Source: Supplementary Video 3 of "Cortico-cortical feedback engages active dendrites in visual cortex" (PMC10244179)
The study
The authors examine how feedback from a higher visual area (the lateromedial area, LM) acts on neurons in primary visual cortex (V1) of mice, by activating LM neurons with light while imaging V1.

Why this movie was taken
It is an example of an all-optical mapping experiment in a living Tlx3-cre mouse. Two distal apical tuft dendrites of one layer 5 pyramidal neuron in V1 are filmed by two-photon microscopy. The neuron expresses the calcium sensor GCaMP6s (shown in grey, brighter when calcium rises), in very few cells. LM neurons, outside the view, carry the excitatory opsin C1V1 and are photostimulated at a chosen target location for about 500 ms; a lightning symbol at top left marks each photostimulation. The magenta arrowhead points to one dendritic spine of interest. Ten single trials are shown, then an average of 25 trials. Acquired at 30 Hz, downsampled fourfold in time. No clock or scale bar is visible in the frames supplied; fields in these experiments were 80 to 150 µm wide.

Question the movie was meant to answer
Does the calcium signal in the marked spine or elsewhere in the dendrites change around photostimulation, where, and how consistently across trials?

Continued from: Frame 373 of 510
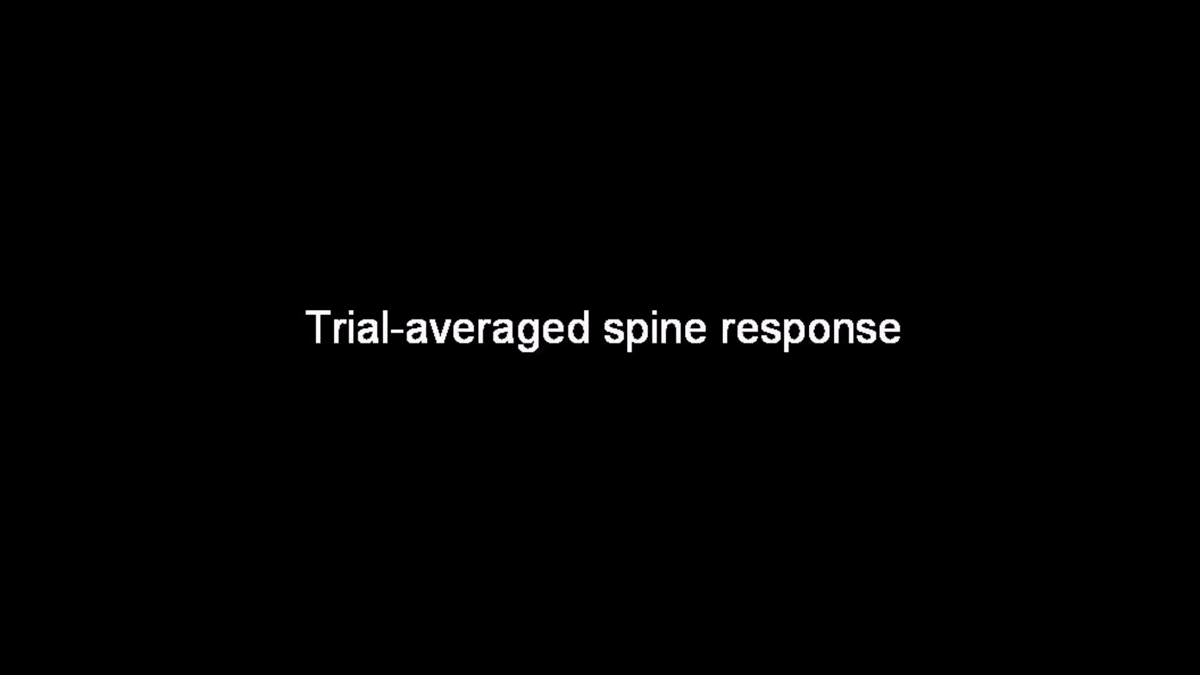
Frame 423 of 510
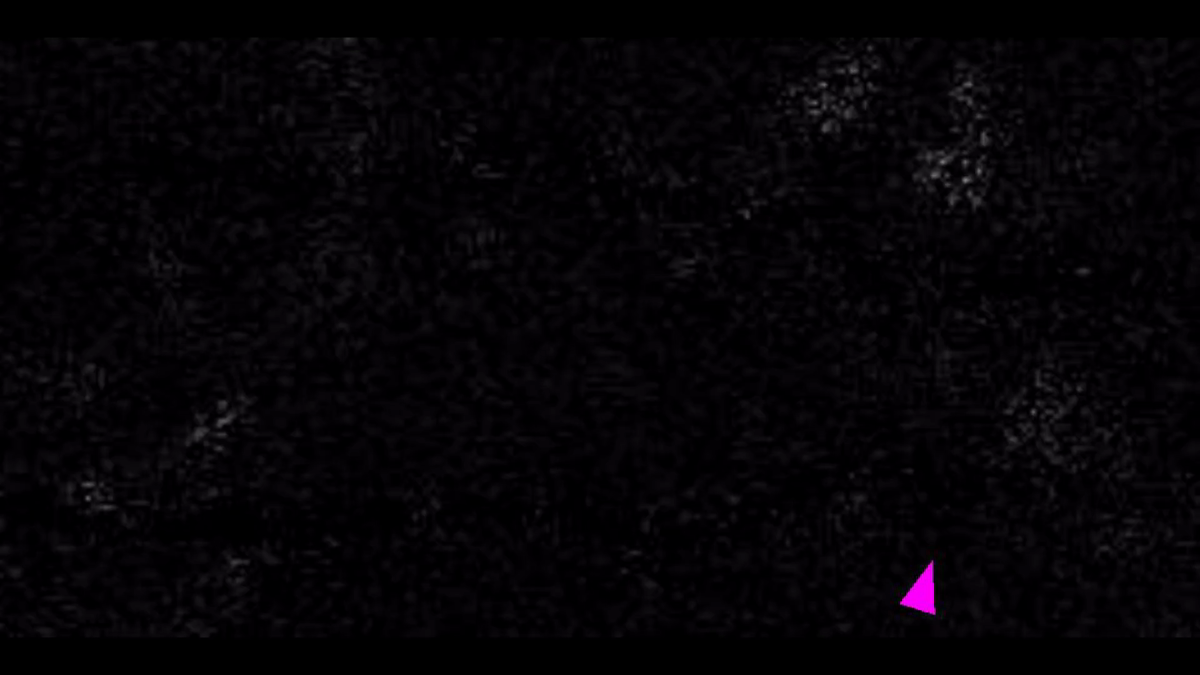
The marked spine shows no calcium signal above the noise at this point in the 25-trial average, and no photostimulation is marked. With no light driving LM, this fits a synapse that receives little input consistently timed across trials. One frame gives no timecourse, so it can serve only as a provisional reference for the response to LM activation.

The steady outlines of both tuft branches, plain in the single trials, are nearly absent, so the average probably shows change from baseline rather than raw GCaMP6s fluorescence. If so, neither shaft has a branch-wide rise, and weak signal no longer simply means low resting calcium.

Several faint, diffuse patches remain away from the marked spine. The clearest coincide with the structures that were steadily brightest in the single trials, so they are probably leftover noise and small position differences at bright objects rather than calcium events.

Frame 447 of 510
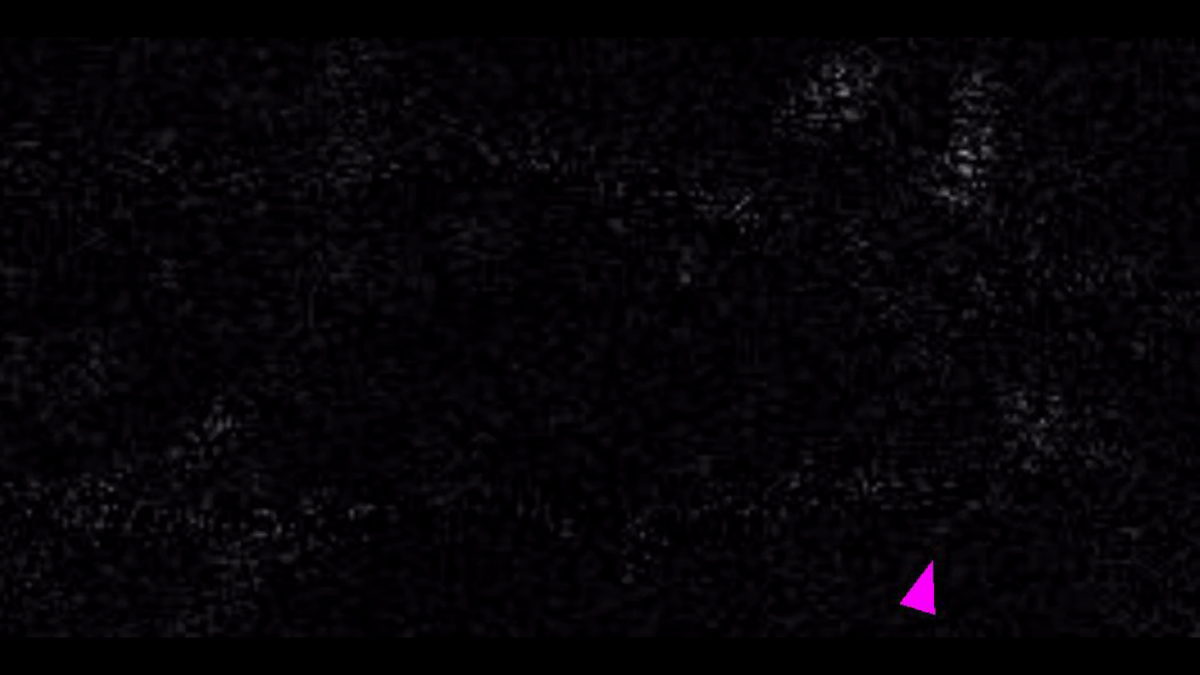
The marked spine stays at noise level throughout this stretch, with no photostimulation marked. This gives the 25-trial average a proper timecourse at rest: without LM drive, no input recurs there at a consistent moment. The single-trial clock may not apply to the average, so the length of this baseline in seconds is uncertain.

The faint structures away from it mostly persist throughout, as expected if they are residual noise at steadily bright objects rather than transients that rise and decay. The short oblique structure above the lower dendrite is a small exception: it brightens briefly early, then settles back, perhaps the diluted trace of an event or movement in some trials.

Parts of the lower shaft are darker than their surroundings early on, which supports the reading that the average shows change from baseline. By the end, both shafts carry faint, broken signal along much of their length. A small calcium rise shared by the tuft is possible, but slight movement or a slow shift in brightness is as plausible, and without a marked light it cannot be assigned to LM.

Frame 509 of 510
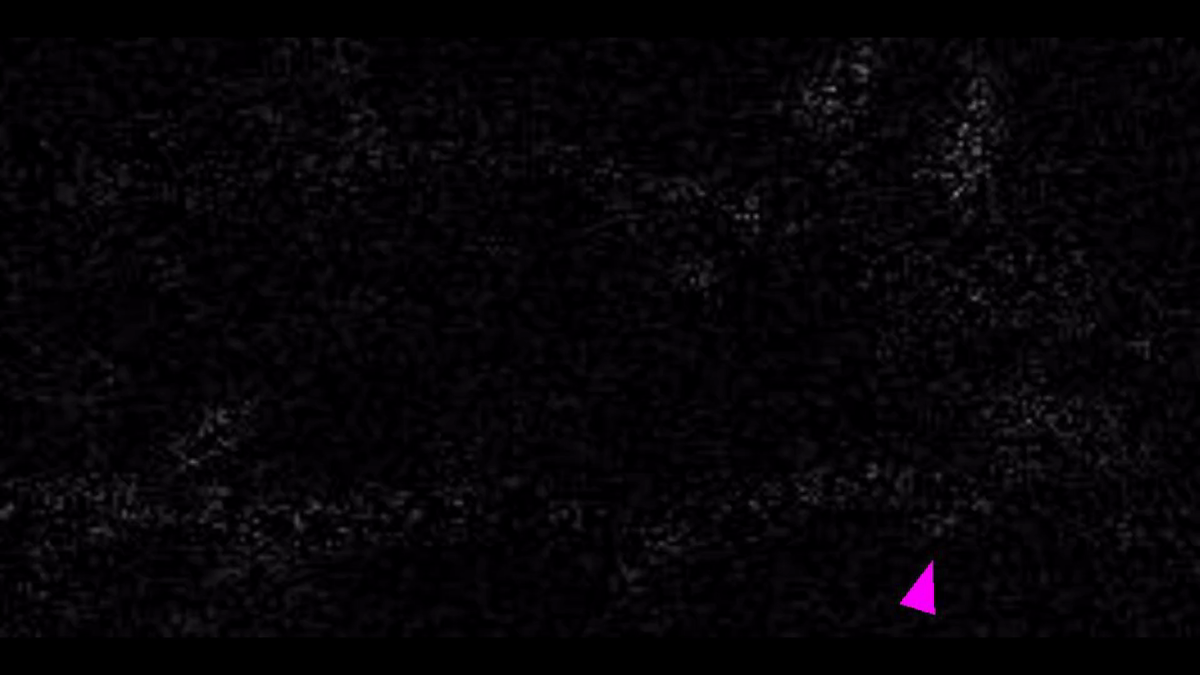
The marked spine carries the one clear transient in the 25-trial average, as expected if LM activation repeatedly drives glutamate release there and calcium enters its head, probably through NMDA receptors. From noise level its head brightens smoothly over about seven frames to a peak, falls to half in about thirteen more, and is close to noise again near the end. The shape matches the single-trial transient but is stretched about threefold in movie frames, so the average is probably shown on a finer time base than the trials. Matched to the single-trial clock, the rise takes roughly a third of a second and the fall to half about 0.6 s, plausible for GCaMP6s. No light symbol appears in the average, so the link to LM rests on trial alignment and on the single-trial responses.

No comparable transient runs along either shaft, so the input stays local even with noise reduced. The shafts' faint signal starts to climb before the spine does and outlasts it, at a few percent of the spine's rise, making slow brightness or position changes likelier than a shared calcium response. The neurite's swelling shows no transient at all, supporting spontaneous activity there. A recurrent, spine-specific response is thus well supported, while a direct LM synapse remains unproven.

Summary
In the superficial cortex, the layer 5 neuron's tuft receives excitatory input on spines, whose narrow necks largely confine synaptic calcium. LM neurons were driven with light outside the view, and GCaMP6s reported the effect on two tuft branches. Times assume 7.5 movie frames per second. The marked spine stayed near noise at rest, apart from one small spontaneous transient at about 1 s. At each of ten stimulations (starting at about 3, 7, 11, 15, 23, 27, 31, 35, 39 and 43 s), its head brightened alone, peaked as the light ended and faded over about a second; the eighth response was about half size. Neither shaft rose with the light. Once, at about 10 s and before the third light, both branches lit up along their length, fitting back-propagating action potentials or a widespread dendritic event; the marked spine barely joined in. A thin neurite between the branches was repeatedly active, mostly without relation to the light. In the 25-trial average, the marked spine was quiet, rose smoothly, and decayed while the shafts showed no matching transient.

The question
The movie answers this for the marked spine. Its calcium rises during photostimulation in ten of ten trials, first clearly about a quarter to 0.4 s after the light symbol appears in most of them, and remains local to its head. It does not rise in the longer gap between the fourth and fifth lights. The average supports a recurrent, spine-specific response, although no light symbol is shown there and its time base appears about threefold finer than that of the trials. Other structures fluctuated without consistent stimulus timing. The one branch-wide event began before a light, so it was not evoked by it. The movie cannot show whether LM axons contact this spine directly or reach it through other V1 neurons, nor exclude very small shaft signals.

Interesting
The marked spine's response is present every time but not always equal: one in ten was about half size with unchanged timing. Fewer vesicles released or uneven LM recruitment could explain this; a focus shift is less likely because the neighbouring shaft kept its brightness. Display saturation hides finer differences among the stronger responses. Imaging LM spiking alongside the spine, with a calcium-insensitive marker, would separate these causes.

The tuft-wide event barely raised calcium in the marked spine, yet the spine responded fully to LM stimulation about a second later. Synaptic and tuft-wide signals can therefore be told apart here, and a preceding tuft-wide event did not visibly suppress the input. This is one event; pairing LM stimulation with evoked somatic bursts at set delays would test whether they interact.

The thin neurite and its swelling brighten together without light, suggesting spiking in an axon with a bouton, possibly from another cell. I am fairly confident the activity is spontaneous, less so about its identity, because focus may contribute. A volume stack or later electron microscopy could trace it, and cross-correlation with spine signals could test whether it influences this tuft.

